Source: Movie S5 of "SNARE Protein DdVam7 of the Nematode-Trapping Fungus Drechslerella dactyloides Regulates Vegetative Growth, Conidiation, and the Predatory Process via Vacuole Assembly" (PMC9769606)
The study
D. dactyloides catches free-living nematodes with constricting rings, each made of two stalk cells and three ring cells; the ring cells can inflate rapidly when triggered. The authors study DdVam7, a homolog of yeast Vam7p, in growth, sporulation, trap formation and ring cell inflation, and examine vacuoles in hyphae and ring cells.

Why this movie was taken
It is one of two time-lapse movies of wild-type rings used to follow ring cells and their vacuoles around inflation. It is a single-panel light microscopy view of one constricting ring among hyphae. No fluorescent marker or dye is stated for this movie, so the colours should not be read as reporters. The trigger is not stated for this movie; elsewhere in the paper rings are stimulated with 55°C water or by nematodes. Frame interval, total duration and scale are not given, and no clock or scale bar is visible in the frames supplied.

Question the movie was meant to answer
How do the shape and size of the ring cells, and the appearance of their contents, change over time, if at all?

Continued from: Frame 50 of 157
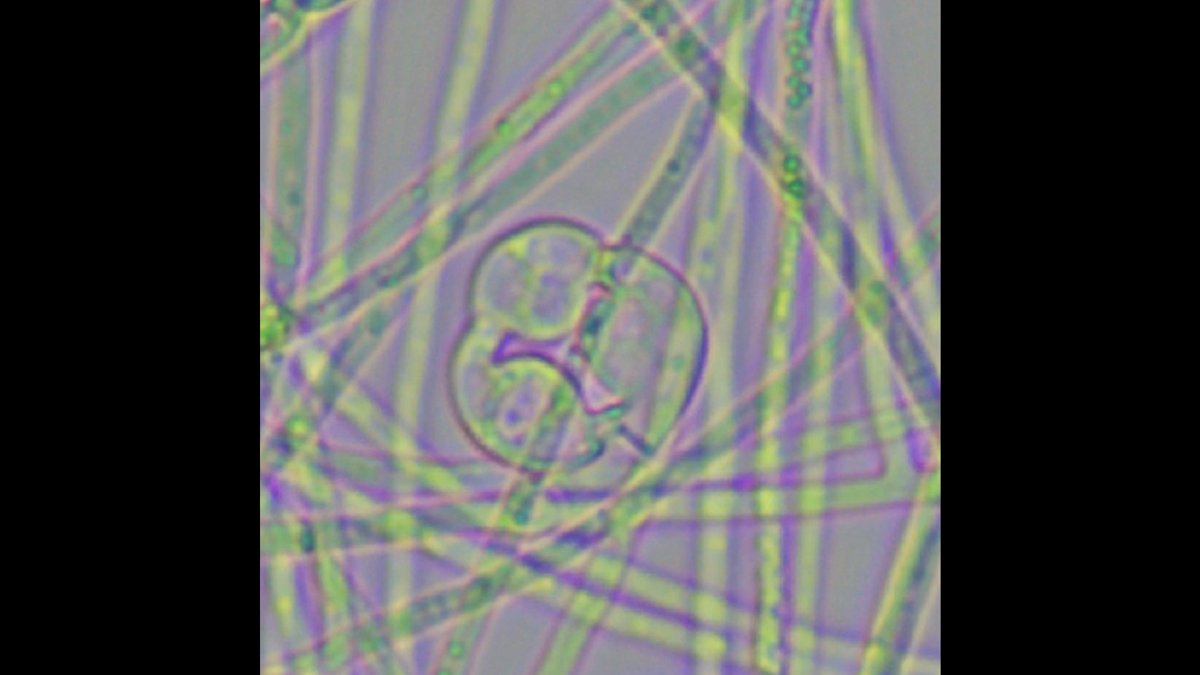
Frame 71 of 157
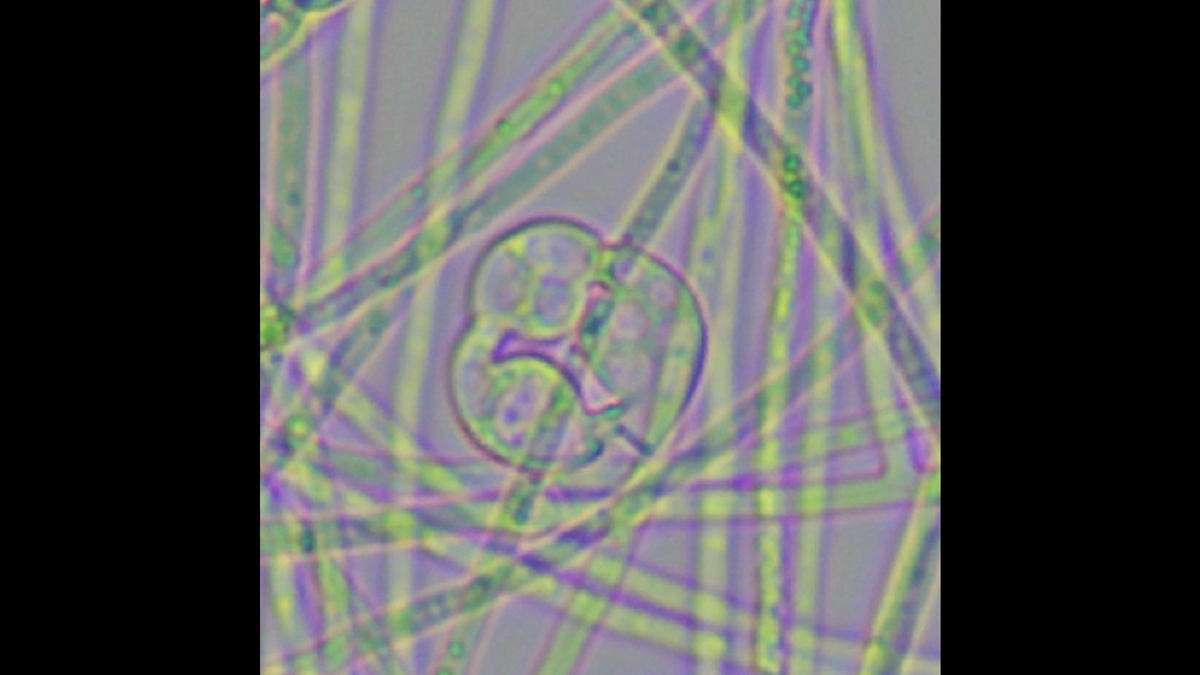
The third ring cell now shows the same subdivided contents as the other two. Its faint outlines resolve into three rounded pale compartments, from near one junction to mid-cell, with denser seams between them. This cell's interior changes far more than the surrounding hyphae do, so focus drift alone is a poor explanation, and its contents are probably rearranging. If the compartments are vacuoles, smaller ones may have filled, rounded up or coalesced, squeezing cytoplasm into the gaps, but no merger is seen and these possibilities cannot be separated.

The outer walls and lumen remnant do not change, so the rearrangement brings no further closure. In the cell across from the one beside the widest cleft, the two ovals and the junction compartment stay separate, and their partitions sharpen further. In the elongated compartment beside the widest cleft, the main dense body stays put and a fainter one beside it becomes easier to see. All three cells remain swollen while still holding several compartments.

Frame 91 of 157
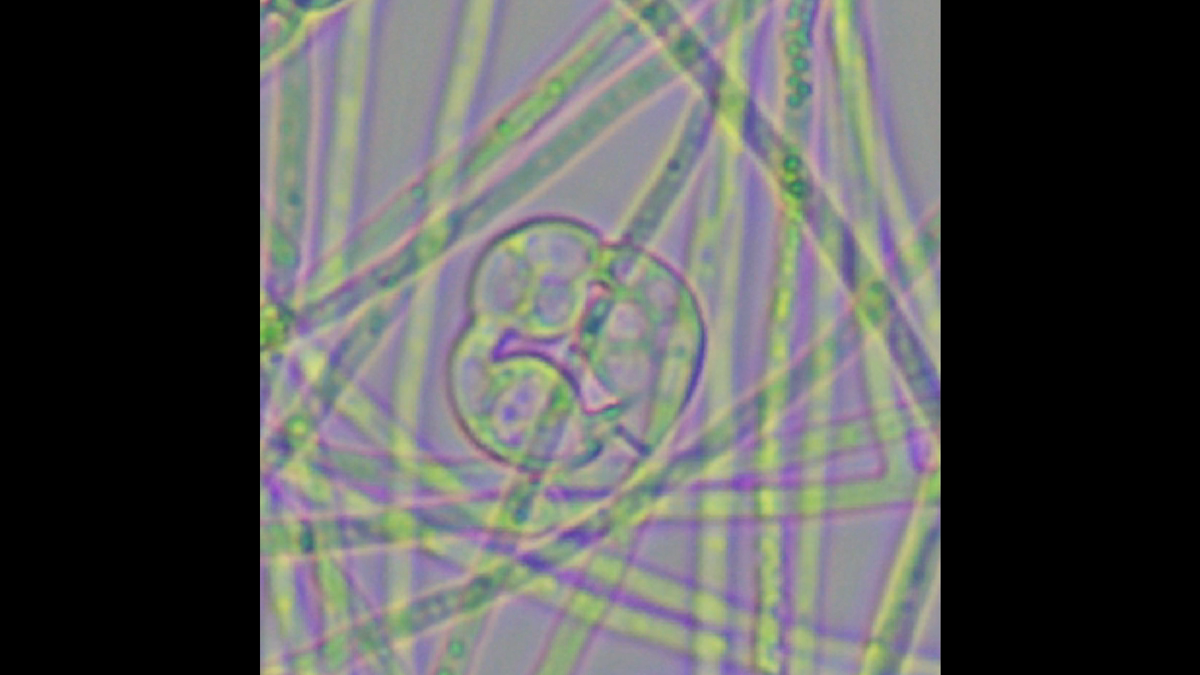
The sprung ring cells keep their size around the same three-armed lumen remnant, and none of their large compartments is seen to merge or divide. The third ring cell changes most, and only slightly: its row of rounded compartments becomes better outlined against the denser seams, while their arrangement stays the same. In the cell across from the one beside the widest cleft, the pale compartments remain pressed together but separate.

If these are vacuoles, contact alone has not led to fusion here. Their membranes may not be primed for it, or the interval may be too short. Sharper outlines without a clear size change could come partly from the small focus drift that still affects the surrounding hyphae, so neither filling nor water movement between compartments can be inferred. The two dense bodies in the elongated compartment stay close together with only slight changes in position and contrast, which fits bodies that are held in place but does not exclude slow drift.

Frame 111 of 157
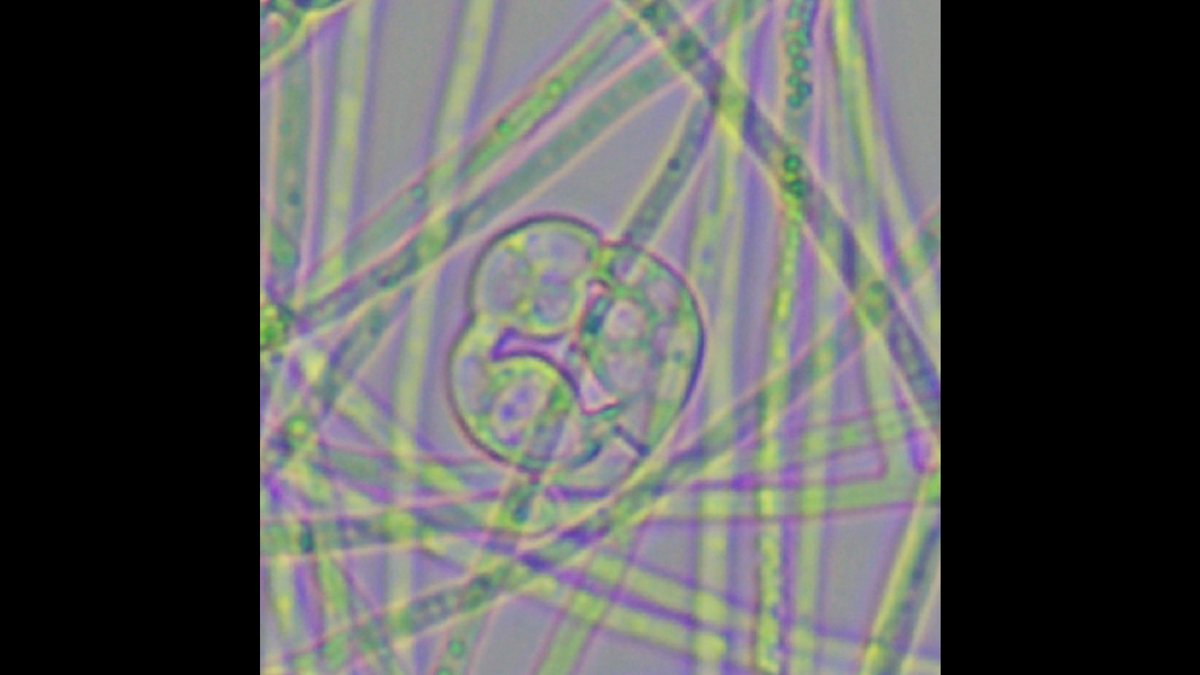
The third ring cell goes on changing inside while all three cells keep their swollen size around the same open, three-armed lumen remnant. Its central compartments stand out more strongly and a further pale profile emerges beside the row, partly hidden by an overlying hypha. The surrounding hyphae hardly change, so this is probably real rearrangement of contents in that cell, although no merger, division or clear gain in size can be made out. The other two cells keep the number and arrangement of their pale compartments, probably vacuoles.

The two dense bodies in the elongated compartment remain side by side, which again speaks against free drift in fluid sap. They may be tethered, lie in cytoplasm above or below the vacuole, or have had too little time to move.

The trap therefore remains incompletely closed with several separate compartments per cell. Retained size fits an intact plasma membrane and a stretched wall that balances turgor, with no sign of leakage or recovery, but pressure is not measured.

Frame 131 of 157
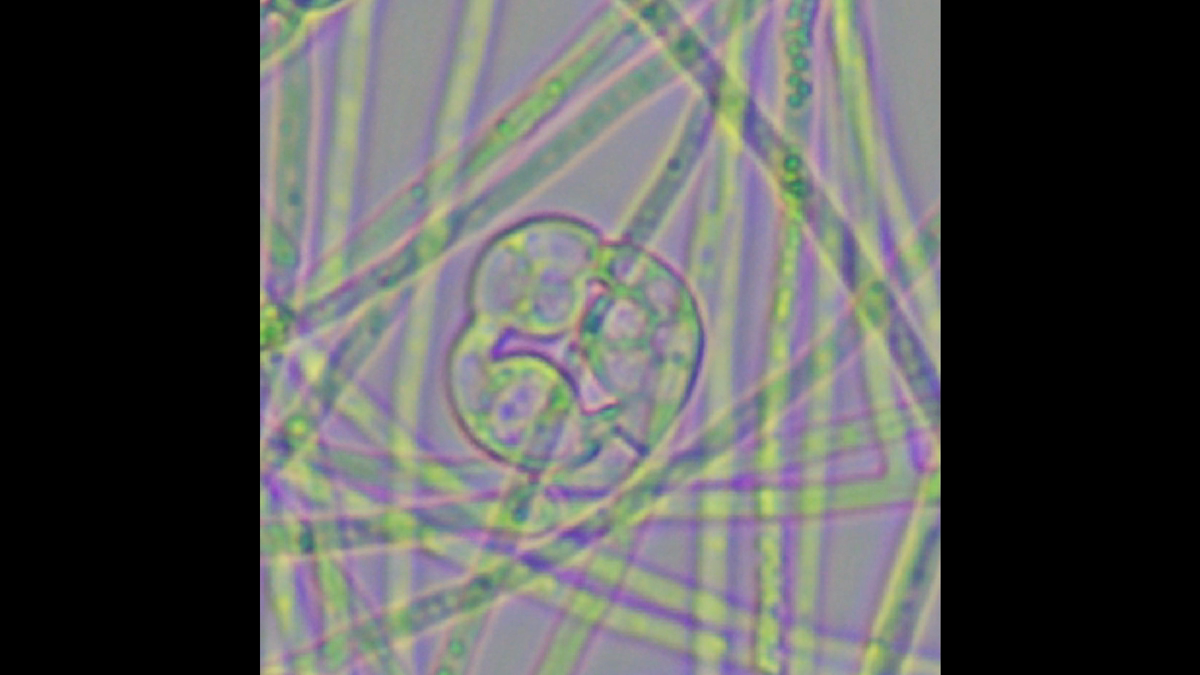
The sprung trap stays the same size: no ring cell visibly swells, shrinks or merges compartments, and the three-armed lumen remnant keeps its outline. The two dense bodies in the elongated compartment also keep their positions, which again favours tethering or very little elapsed time over free drift.

A short, straight dark line runs from just beyond one lumen arm to the outer wall and is probably the septum at the end of the third ring cell. A small clear segment on its other side could belong to the neighbouring ring cell or to the tip of the stalk, which in this species joins the ring where its ends meet. The line's lack of bowing could mean similar turgor on both sides, but a stiff septum would also stay flat, so it says little about pressure.

The third cell's compartments form a packed cluster rather than a single row, since another pale rounded one lies beside the row toward the outer wall. If these are vacuoles, the cell stays partly inflated with several of them, separated by thin cytoplasm, rather than one dominant vacuole.

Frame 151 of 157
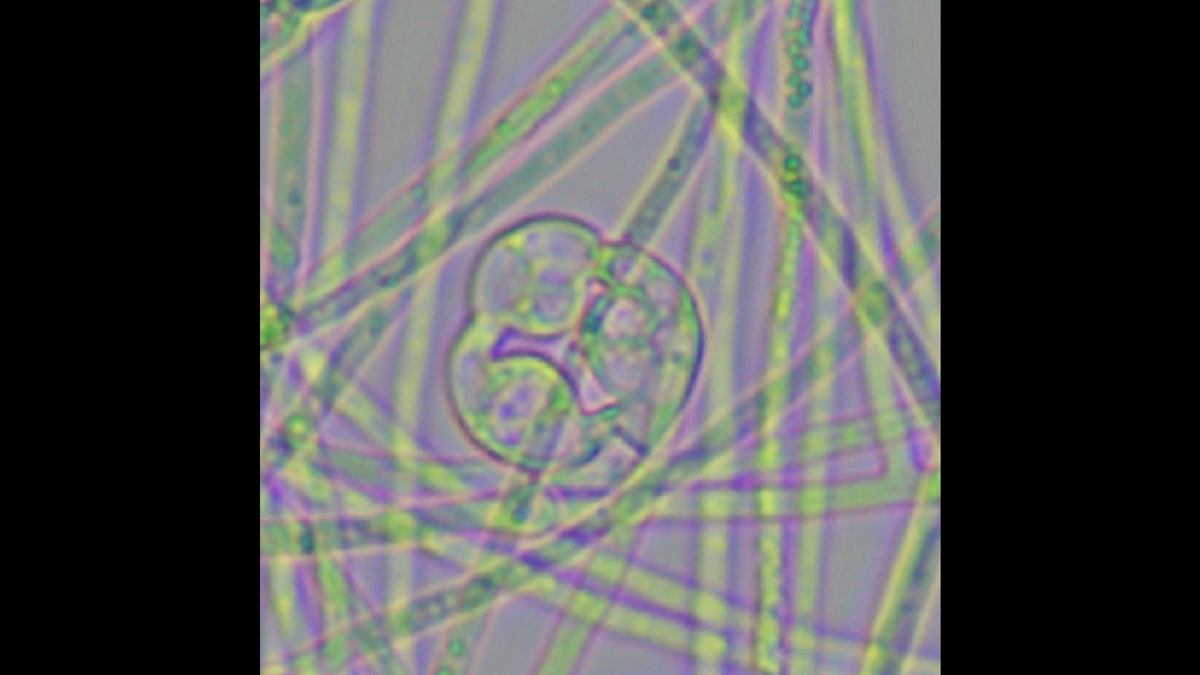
The sprung trap remains at its plateau size, with all three ring cells holding their swollen outline around the same three-armed lumen remnant. None of the pale compartments, probably vacuoles, is seen to merge or divide. In the third ring cell, the seam between the two central compartments looks thinner, and small pale bodies now line it and the compartment edges; these may be minor vacuoles or droplets caught in the remaining cytoplasm. The change is slight but larger than in most of the surrounding hyphae, so this cell may still be adjusting its contents while the other two have gone quiet. The two dense bodies in the cell beside the widest cleft keep their places, and the probable septum stays straight.

The response therefore has two phases: abrupt swelling, then slower, limited change in the contents without further closure. Persistent partitions show that these compartments need not become one for a cell to stay partly inflated. They do not rule out a role for vacuole fusion in completing inflation, or in the swelling itself, because that step was not captured and the resting vacuoles were never resolved.

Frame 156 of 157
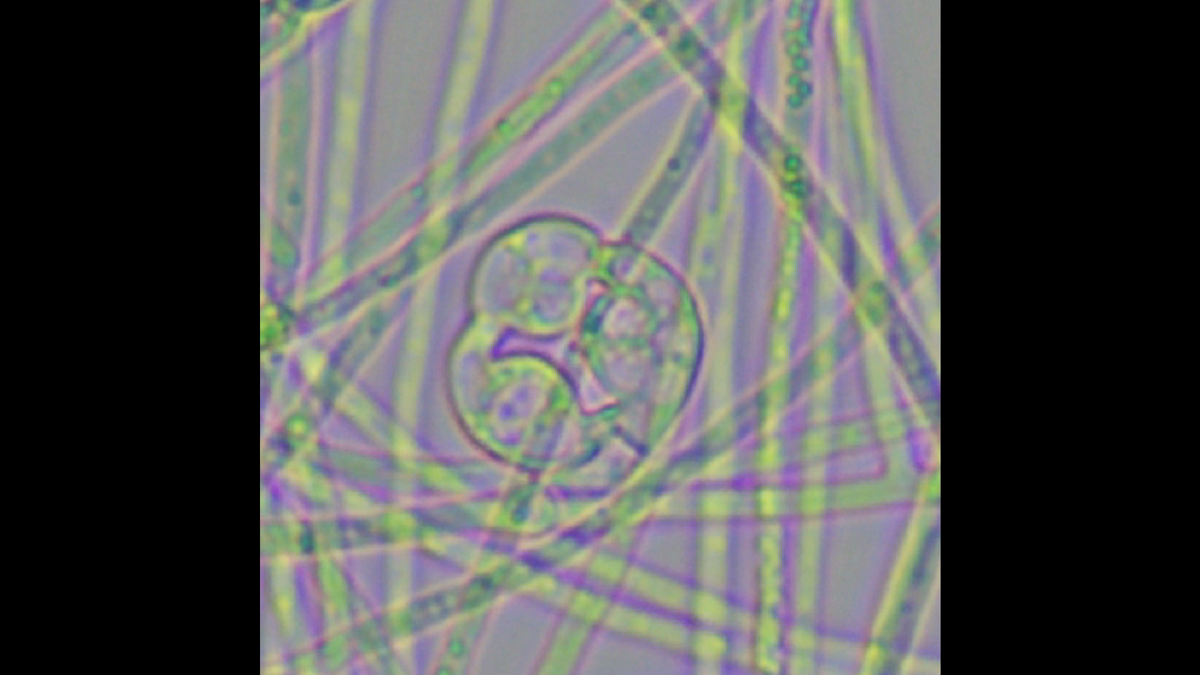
The sprung ring cells do not visibly change over this last interval, which is too short and too nearly a repeat of one image to add evidence for stability. All three stay swollen around the same three-armed lumen remnant, the pale compartments (probably vacuoles) keep their partitions, and the two dense bodies beside the widest cleft stay in place. The trap therefore ends incompletely closed: about 15% of the original lumen area is still open. No turgor loss is apparent, as expected if the plasma membrane survived its sudden expansion and the stretched wall balances the pressure.

Across the movie, slender cells with no resolved vacuoles become swollen cells containing several large compartments each. In the companion movie of a ring that inflates completely, small compartments give way to one large round one in each cell and the cells come to touch. Here neither endpoint is reached. That pairing suggests that vacuole fusion and full closure go together, but one ring of each kind cannot show which causes which. Testing DdVam7's part would need the mutant and a vacuole dye.

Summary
A constricting ring is a pressure-driven trap: three ring cells surround an opening and, when triggered, take up water and bulge inward. In this wild-type ring the cells are slender and fairly even inside at frames 1–8. By frame 9 all three have swollen, with no intermediate stage captured, but they do not close the lumen: a three-armed gap of about 15% of the original lumen area remains to the end, and the ring's size stays steady. This is therefore incomplete inflation. In this species the outer layer of the lumen-side wall ruptures, the inner layer stretches and a membrane reserve is used up during inflation (PMC10651832); none of these is visible here.

The contents appear subdivided into several compartments per cell, probably vacuoles, and stay so. Small bodies are seen at frame 14, larger compartments in one cell at frame 22, in the second at frame 29 and in the third by frames 58–71. Until about frame 29 the whole field was refocusing strongly, so the early order may be the order of coming into view. Later changes in the third cell exceed those in the hyphae around it. Each image is held for several frames and no clock is shown, so only the order of new images is known.

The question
The movie answers clearly for cell shape and size, and partly for the contents. Between frames 8 and 9 the ring cells change from slender arcs to swollen, rounded cells about twice as wide, expanding inward; size is then steady to frame 156 and the lumen is never fully closed. The contents go from fairly even to several separate compartments per cell, with no merger seen and no single dominant vacuole. In the companion movie of complete inflation, small compartments give way to one large round compartment in each cell, while the surrounding hyphae barely change, and the cells come to abut, leaving only small gaps. The comparison suggests that full closure and vacuole fusion go together, without showing which depends on which, and it rests on one ring of each kind. Vacuole identity is probable, not proven, without a dye. Inflation speed, trigger and the reason this ring stopped short remain unknown.

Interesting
1. The ring's outer outline becomes about a tenth narrower and notches at cell junctions on inflation (frame 1 versus 14). The outer wall may shorten or bend as the cells round up, helping to tighten the trap. The completely inflating ring also contracts by about a tenth, which makes chance tilt less likely. I am confident of the change, less of its cause. High-speed 3D imaging of stained walls would test this.

2. The three cells swell together at this frame rate, but the third cell's contents keep changing longest (frames 50–151), after the other two have gone quiet. Swelling may be coordinated while vacuole remodelling is cell-autonomous. Confidence is moderate that the late change in the third cell is real, because the hyphae around it change much less; it is low for the order of the first two cells, where refocusing could stagger their appearance. Vacuole-membrane and plasma-membrane markers in timed 3D stacks would decide.

3. Two dense bodies stay close together within the outline of one compartment (frames 71–156), and a third sits near its far end from frame 29 onward. They could be tethered vacuolar inclusions, or organelles or cytoplasm lying over the vacuole. I am confident that they persist, but not of their identity. Optical sectioning with vacuole, lipid, polyphosphate and nuclear stains, plus particle tracking on a known clock, would distinguish these.

